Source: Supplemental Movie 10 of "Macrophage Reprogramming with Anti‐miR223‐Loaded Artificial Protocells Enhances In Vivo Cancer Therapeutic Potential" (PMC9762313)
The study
The authors make protocells, cell-like capsules about 2 µm wide with a cross-linked protein-polymer membrane, load them with anti-miR223 (a short strand meant to inhibit microRNA-223), inject them into zebrafish and test what they do to innate immune cells and to melanoma.

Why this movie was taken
It belongs to the tests of loaded protocells in living tissue. A 3-days-post-fertilization Tg(mpeg1:FRET) larva, anaesthetised and mounted in agarose, was injected locally in a flank somite; filming is from about 0.5 h after injection. Dim green: macrophages (mpeg1 reporter). Bright green: FITC-labelled protocell shells. Red: anti-miR223-Cy5 cargo; overlap with green looks yellow. White ellipses at the start mark protocell locations. Single panel, confocal time-lapse (larval images are normally shown as maximum projections); the printed clock runs from 0 to 108 min. Frame interval is not stated and no scale bar is seen in the frames.

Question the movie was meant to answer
How do macrophages and loaded protocells at the injection site behave relative to each other over time, and where are the shell and cargo signals found?

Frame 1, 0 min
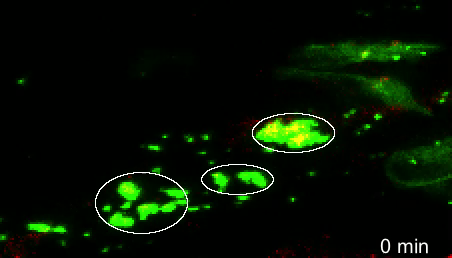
The system is a wounded flank somite in which tissue macrophages meet a deposit of foreign capsules. In zebrafish larvae, macrophages crawl between muscle fibres, are drawn by signals from damaged cells, and engulf particles around 2 µm wide into phagosomes that mature into acidic, degradative compartments. The needle wound may therefore recruit them as much as the protocells do. Anti-miR223 must get beyond such a compartment into the cytosol to inhibit its microRNA, so following shell and cargo separately tests delivery as well as uptake.

About half an hour after injection, most of the protocell shell signal lies in clumps apart from the macrophages, with smaller pieces scattered between. Cargo overlaps the shell most strongly in the largest clump, nearest the macrophages; the other marked groups show little Cy5, so they may carry less cargo or have lost some. Faint Cy5 outside the shells could be released cargo or background.

Two macrophages are stretched and tapered, as expected of cells crawling through tissue, and a third is partly in view. Small shell spots, some with cargo, overlap their dim mpeg1 reporter, so uptake may already have begun, although a projection could also place particles above or below a cell.

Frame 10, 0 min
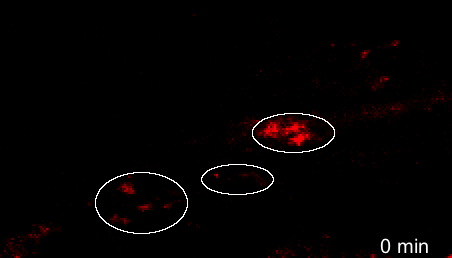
No biological time has passed: the clock still reads 0 min, and the macrophages and shells are simply not displayed in this Cy5-only view of the same scene. It shows cargo that bright FITC had masked.

The protocells carry anti-miR223 unevenly. Cy5 is strong but patchy in the largest clump, and several shells in the farthest marked group also hold distinct cargo spots, so that group is less empty than I suggested. The middle pair holds very little. Uneven loading, early leakage or differences in depth could each explain this.

Cargo spots also lie where the two stretched macrophages were. One in the upper cell coincides with a shell spot, as expected of an engulfed protocell. The lower cell's spot had no equally bright shell, perhaps because the acidic phagosome dims pH-sensitive FITC, or because cargo and shell have separated; autofluorescence is also possible. A faint Cy5 band beside this cell could be cargo spread along the tissue, or background.

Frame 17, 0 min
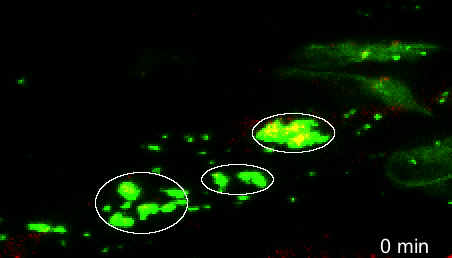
The merged view is back with the clock still at 0 min, so no biological time has passed and the macrophages and protocells have not moved. What it adds is how shell and cargo match up at the start.

In the clumps, Cy5 peaks lie inside shell masses, as expected if anti-miR223 is still held by many protocells. The small scattered shells between the clumps show almost no cargo. They may be single protocells whose Cy5 is too faint to detect, or emptied or broken shells.

Within the upper macrophage's outline the mismatch runs both ways: one shell spot carries cargo, others show little, and a Cy5 spot at the cell's edge has no clear shell. The lower macrophage's Cy5 spot lies over its thick body, with only weak shell signal beside it. Shell without cargo is therefore not proof of cytosolic release, because such shells also occur outside cells.

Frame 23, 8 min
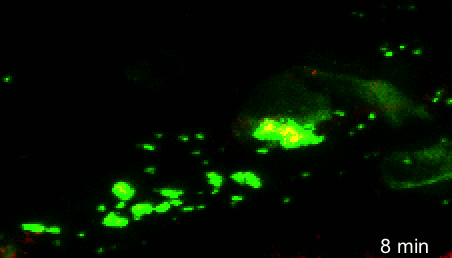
The upper macrophage has probably left its track and spread over the largest, most cargo-rich protocell clump. By 4 min its tapered body has become a broad, thin sheet with an arm along the clump's flank; by 8 min its old position is empty and the sheet arches over the clump. Such flattening suggests actin-driven protrusion gripping a target too large to swallow at once. Contact is clear; engulfment is not, because the bright shells hide any phagocytic cup.

Several small shells that overlapped this cell stay behind, so, correcting my earlier suggestion, those were probably outside it. Its cargo-bearing shell spot, however, is gone from there, and a Cy5 spot with little shell now lies on the sheet's upper edge. That may be engulfed cargo carried along, although the lower macrophage's process meets the sheet there, so ownership is uncertain.

The lower macrophage and the partly visible one largely hold their ground, and the distant clumps remain uncontacted, so the response is still local.

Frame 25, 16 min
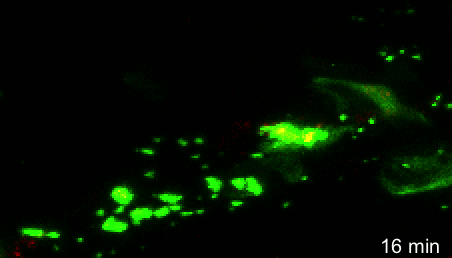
The macrophage on the largest clump appears to be working the protocells mechanically and probing for more. It withdraws the sheet that arched over the clump by 12 min; by 16 min a thin mpeg1 lamella spreads from the opposite flank to the nearer clump of the middle pair, while a short tapered process remains at one end. Such a fast switch fits actin protrusion collapsing on one side and restarting on another.

The held clump pinches into two lobes, then elongates, while the farther clumps keep their shapes, so the macrophage is probably pulling it or packing it into phagosomes. The newly touched clump also gains a notch. Complete engulfment remains unproven.

Cy5 peaks stay inside the shell mass, but visible Cy5 in the clump falls by about a third from 8 to 16 min. The faint Cy5 outside the cells, present beside the clump since the start, fades too, so bleaching probably contributes and cargo loss cannot be judged. A Cy5 spot lies where the sheet is withdrawing at 12 min, and another at the clump's edge by 16 min. Carried cargo may have been drawn in, although the spots' identity is uncertain.

The second stretched macrophage forks, its new branch reaching toward a small shell, but its Cy5-bearing body stays put.

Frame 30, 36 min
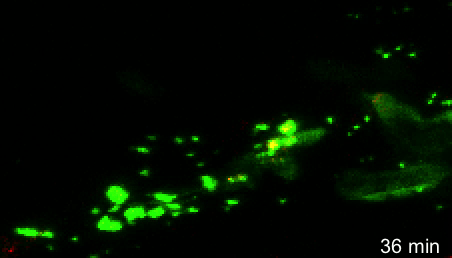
The contacting macrophage is dismantling protocell clumps, probably by pulling pieces free and engulfing some. The clump its lamella had touched loses about 70% of its shell signal between 16 and 24 min, leaving small fragments with visible Cy5. From 20 min a faint mpeg1 tongue runs on past the other clump of the pair toward the far group, yet that neighbour stays compact and keeps over nine-tenths of its signal over the same 8 min. Bleaching and brief contact therefore do not explain the loss; uptake with acid-quenched FITC fits, although removal or a depth change could look similar.

The largest clump loses a lobe by 24 min, then splits by 36 min. Its most cargo-rich piece shifts within the macrophage's outline to the end opposite an elongated process, suggesting it is carried by the cell. New faint Cy5 specks with little shell lie over the lamella, perhaps cargo in phagosomes with dimmed or degraded shells; this does not show cytosolic release.

Uptake is selective or incomplete: the process touches a small shell at 20 min, yet a shell remains beyond its tip. The second stretched macrophage retracts its fork while keeping its Cy5, and the third extends toward the deposit.

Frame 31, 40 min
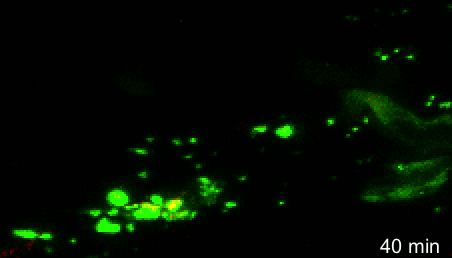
The contacting macrophage has left the largest clump and pulled itself onto the farther group of protocells, apparently carrying cargo-rich shells with it. At 36 min faint mpeg1 processes from its lamella already ran to the edge of that group, so the body probably followed an established protrusion. By 40 min its body and elongated process are gone from the old site, and strong Cy5 with shell appears among clumps that had shown little cargo. Nearby free shells barely moved, so tissue drift cannot explain this. It is the best evidence so far for engulfment, although surface-stuck protocells could also be carried.

Uptake was incomplete: two shell masses stay behind, the rounder one now with little Cy5, so its earlier overlap was probably cargo in the cell or was removed. The remaining clump of the middle pair, compact until now, breaks into granules within faint mpeg1 signal, probably as the macrophage takes it apart in passing. Cargo still largely travels with shell, giving no sign of cytosolic release.

The second macrophage's front broadens slightly with its Cy5; the third retracts and splits into two arms, so its advance was not sustained.

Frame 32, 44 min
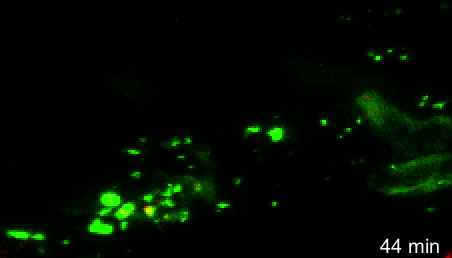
The contacting macrophage has spread over the site and is breaking the protocell deposit into scattered packets. At 40 min it was compact and nearly hidden by shell; now a thin mpeg1 sheet surrounds the pieces, with a broad lobe and a faint arm reaching back toward its old site. Meanwhile the central shell mass breaks into an oblique clump and smaller pieces. These and the most cargo-rich shell shift toward the far clumps, while free shells keep their spacing, so the cell is probably moving them actively.

The granular shell cluster is replaced by a dim lobe holding one spot with both Cy5 and shell. This fits a phagosome, with the other granules moved inward or dimmed by acid, but a projection cannot prove enclosure. Visible Cy5 remains punctate, not spread through the cell, so cytosolic release is unsupported. Its total is only about half that at 40 min, though, and bleaching, depth changes or dilution below detection could each contribute. The two outer clumps still keep their shapes.

The second macrophage pulls back its front, keeping Cy5 specks, and the third's arms shorten and thin; neither is joining.

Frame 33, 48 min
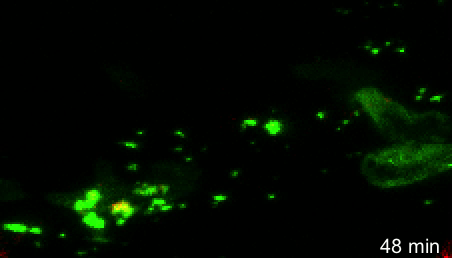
The contacting macrophage is shifting its weight onto the far clumps and gathering its load as it goes. The broad lobe reaching back toward its old site thins to a faint haze, and a packet with both Cy5 and shell, probably the same one the lobe held, now sits much closer to the main mass. Free shells drift together only slightly, so rear retraction carrying a phagosome fits best. The most cargo-rich shell also moves inward, probably joining the oblique clump in one larger mass. Cy5 remains concentrated with shell, which still gives no sign of cytosolic release.

Dim mpeg1 signal now surrounds the outer clumps and extends beyond them as a tapered arm, so the cell is already probing past the deposit. One outer clump is displaced and bilobed and the other changes outline, so both are now being handled; enclosure remains unproven.

The third macrophage reverses its withdrawal: its arms are now joined by a rounded, sheet-like front, probably renewed actin-driven spreading. The second barely changes.

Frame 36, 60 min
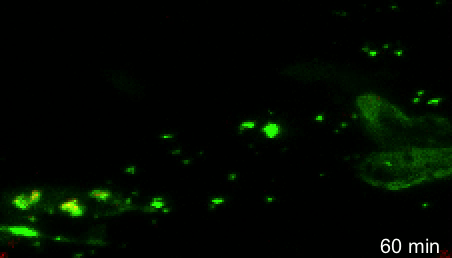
The contacting macrophage is moving off with a load of protocells, probably after engulfing them. By 52 min it throws a thin mpeg1 sheet up to nearby small shells; it then withdraws the sheet while a broad protrusion grows beyond the far clumps. By 60 min the body has followed, leaving a tapered tail. Three packets with shell and Cy5 travel inside its outline while most free shells hardly shift, which strengthens the case for internalised protocells. Two small shells the sheet reached disappear as it withdraws, probably picked up; another remains, so capture is still incomplete.

The outer clumps become one two-lobed packet: the upper lobe loses shell signal first, the lower by 56 min, and Cy5 becomes visible. Free shells stay bright, so sealing into acidifying phagosomes that quench FITC fits better than bleaching, though shell breakdown or loss could contribute. Cargo remains punctate, without visible cytosolic spread.

The second macrophage stays put; the third's rounded front thins slightly.

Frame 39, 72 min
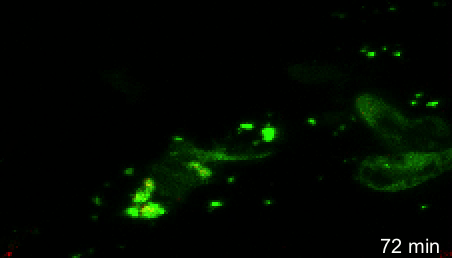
The contacting macrophage reverses direction and heads back toward the injection deposit with its load, its former tail becoming the new front. The turn starts slowly, with the packets shifting back by 64 min and a faint mpeg1 sheet fanning out by 68 min. By 72 min the whole body has crossed over and sent a long process close below the large shell mass it left earlier. Repolarised actin protrusion with rear contraction probably drives this.

All three shell-and-Cy5 packets reverse with the cell and rearrange inside or against it, which strengthens the case for internalisation. Their shells remain visible, so any acid quenching is incomplete, and Cy5 remains punctate.

An unmarked bright shell mass at the far end of the cell's path, beside its body at 60-64 min, shrinks by 68 min and is gone by 72. Shell signal in the carried packets rises by a similar amount, so the macrophage probably picked it up, perhaps as the new lobe of the lower packet. That packet also covers the place of a smaller shell mass that had stayed put while the cell travelled. One small shell shifts toward the advancing cell, suggesting tugging, but another touched by a thin process at 68 min remains. The other two macrophages stay put.

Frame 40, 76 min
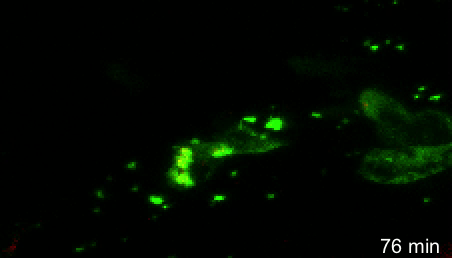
The contacting macrophage is completing its turn by hauling its loaded rear toward the injection deposit. The rear packets advance much farther than the leading tip, so the body shortens as its broad mpeg1 sheet narrows, as expected of actomyosin contraction at the back. Free shells show only a small common drift. At the front, the long process widens into a lamella, and a thin branch reaches the small shell beside the large mass, probably actin-driven probing.

The two rear packets now form one stacked column, and the forward packet becomes more compact. Their Cy5 stays punctate and travels with shell, again fitting phagosomes carried by the cell rather than cytosolic spread.

A bright shell with little visible Cy5 is uncovered where the lower packet had been. It matches, in place and brightness, the shell mass that had stayed there since before the turn, so the macrophage passed over it without keeping it. The larger mass that vanished from the far end of the path is not left there or elsewhere along the track, and the moving packets still hold extra shell signal, so pickup remains the best reading for it. A small shell at the upper edge moves with the macrophage, suggesting attachment or early capture. The other two macrophages remain in place.

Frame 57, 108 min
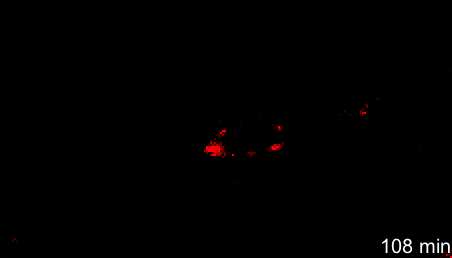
The macrophage finishes its return by spreading over the last large shell mass, then stops travelling and probably processes its catch. By 88 min it is a broad oval and its rear packets have compacted. A thin process at its front reaches past more small shells, then shortens by 100 min and is nearly gone by 108.

The large shell mass shrinks, mainly from 88 to 96 min, to a small spot inside the cell's outline. Free shells stay bright, so engulfment with acid quenching, fragmentation or degradation fits better than bleaching.

The Cy5-only view shows anti-miR223 concentrated in the shell packets around the macrophage's margin. It is displayed about three times brighter than the merge, so it does not mean cargo signal has been kept: in the merges, Cy5 in this cell falls by about 70% from 84 to 108 min. Bleaching, degradation or release diluted below detection could each contribute. A Cy5 spot marks the large mass's remnant, either cargo too weak to see before or cargo brought there by the cell. Weak Cy5 specks with little shell along the lower edge may be cargo separated from shell. No diffuse cytosolic Cy5 is visible, which is weak evidence against release.

The second macrophage keeps faint Cy5. The third stays put while its mpeg1-bright cytoplasm redistributes, and outlying free shells show almost no cargo.

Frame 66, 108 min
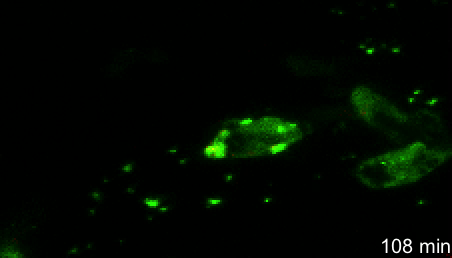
No biological time has passed, since the clock still reads 108 min. With the macrophages and shells shown again, the merge indicates where anti-miR223 has ended up. Cy5 looks weaker than a moment ago only because the single-channel view was displayed more brightly.

The contacting macrophage holds most of the visible cargo in discrete packets at its margin. The strongest Cy5 lies in the largest shell packet at one end, and weaker Cy5 matches the neighbouring packet, the opposite one and the large mass's remnant. This pattern, after the packets travelled with the cell, fits protocells in phagosomes, although a projection cannot exclude some stuck to its surface. One shell at its upper edge has no clear Cy5, while two weak Cy5 specks on its lower rim have little shell. Separation of cargo from shell is therefore possible, but cytosolic delivery remains undemonstrated.

The second macrophage's Cy5 lies in its thick body without a distinct shell, so quenched or degraded shell and autofluorescence both remain possible. The third overlaps a small shell without visible cargo. Many free shells remain uncollected, so clearance is incomplete.

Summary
In this wounded flank somite, one macrophage found, broke up and gathered a deposit of foreign protocells. At 0 min, about half an hour after injection, most shells sat in clumps apart from the cells. By 8 min the upper stretched macrophage had probably spread over the most cargo-rich clump. By 36 min that clump had split, and one clump of the middle pair had lost most of its shell signal while its neighbour had not. At 40-44 min the cell had moved among the farther clumps, bringing cargo-rich shells and breaking the deposit into packets. It travelled beyond them by 60 min, reversed by 72 min with its packets, and by 108 min had rounded up over the last large mass, which shrank to a remnant. Actin-driven protrusion, rear contraction and phagocytosis probably drove this. Cy5 stayed punctate, mostly with shell, but faded strongly. The two other macrophages reshaped but barely travelled, and many small free shells remained.

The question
The movie answers partly. It clearly shows a macrophage contacting, gathering and carrying loaded protocells, from contact at 8 min, through the move at 36-40 min, to the reversal with its load at 60-72 min. Packets turning with the cell while free shells hardly shift strongly support engulfment, although projections cannot exclude surface attachment. At 108 min most visible cargo lies with shell in packets at this macrophage's margin; free shells show almost none. The closing Cy5-only view is displayed about three times brighter than the merge. In the merges, Cy5 fades in the clumps, outside cells and in the second macrophage too, so bleaching probably contributes and cargo retention cannot be measured. Weak Cy5 specks without clear shell suggest possible separation. No diffuse cytosolic Cy5 appears, but diluted release could be missed. Phagosomal escape and microRNA-223 inhibition are not shown. In a companion somite recording of protocells without labelled cargo, several macrophages also gather, so visible cargo is not needed for recruitment. Macrophages recruited to needle-stick flank wounds also engulf protocells (PMC11385641). Without a mock injection, wound attraction cannot be separated from protocell attraction.

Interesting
1. One macrophage did nearly all the collecting while two neighbours stayed local. They could differ in activation, earlier uptake or tissue confinement. The difference is clear here, but this is one larva. Tracking more larvae, with a mock-injected wound and an activation reporter such as tnfa, would test it.

2. The loaded macrophage turned back to a mass it had left at 40 min, and reduced it to a remnant by 108 min. It may have followed a persistent cue, or met the mass by chance; I am unsure which. Repeated tracking, with leftover masses ablated or new ones placed, would distinguish these.

3. Shell signal fell in several handled clumps, sometimes revealing Cy5, while free shells stayed bright: one clump lost about 70% between 16 and 24 min as its neighbour kept over 90%. Acid quenching is plausible, since FITC's pKa is about 6.4 (PMC3220666), with degradation or fragmentation as alternatives; my confidence is moderate. A pH-insensitive shell dye, a lysosome marker and a vacuolar ATPase inhibitor would separate them; a galectin reporter would test for phagosome rupture.

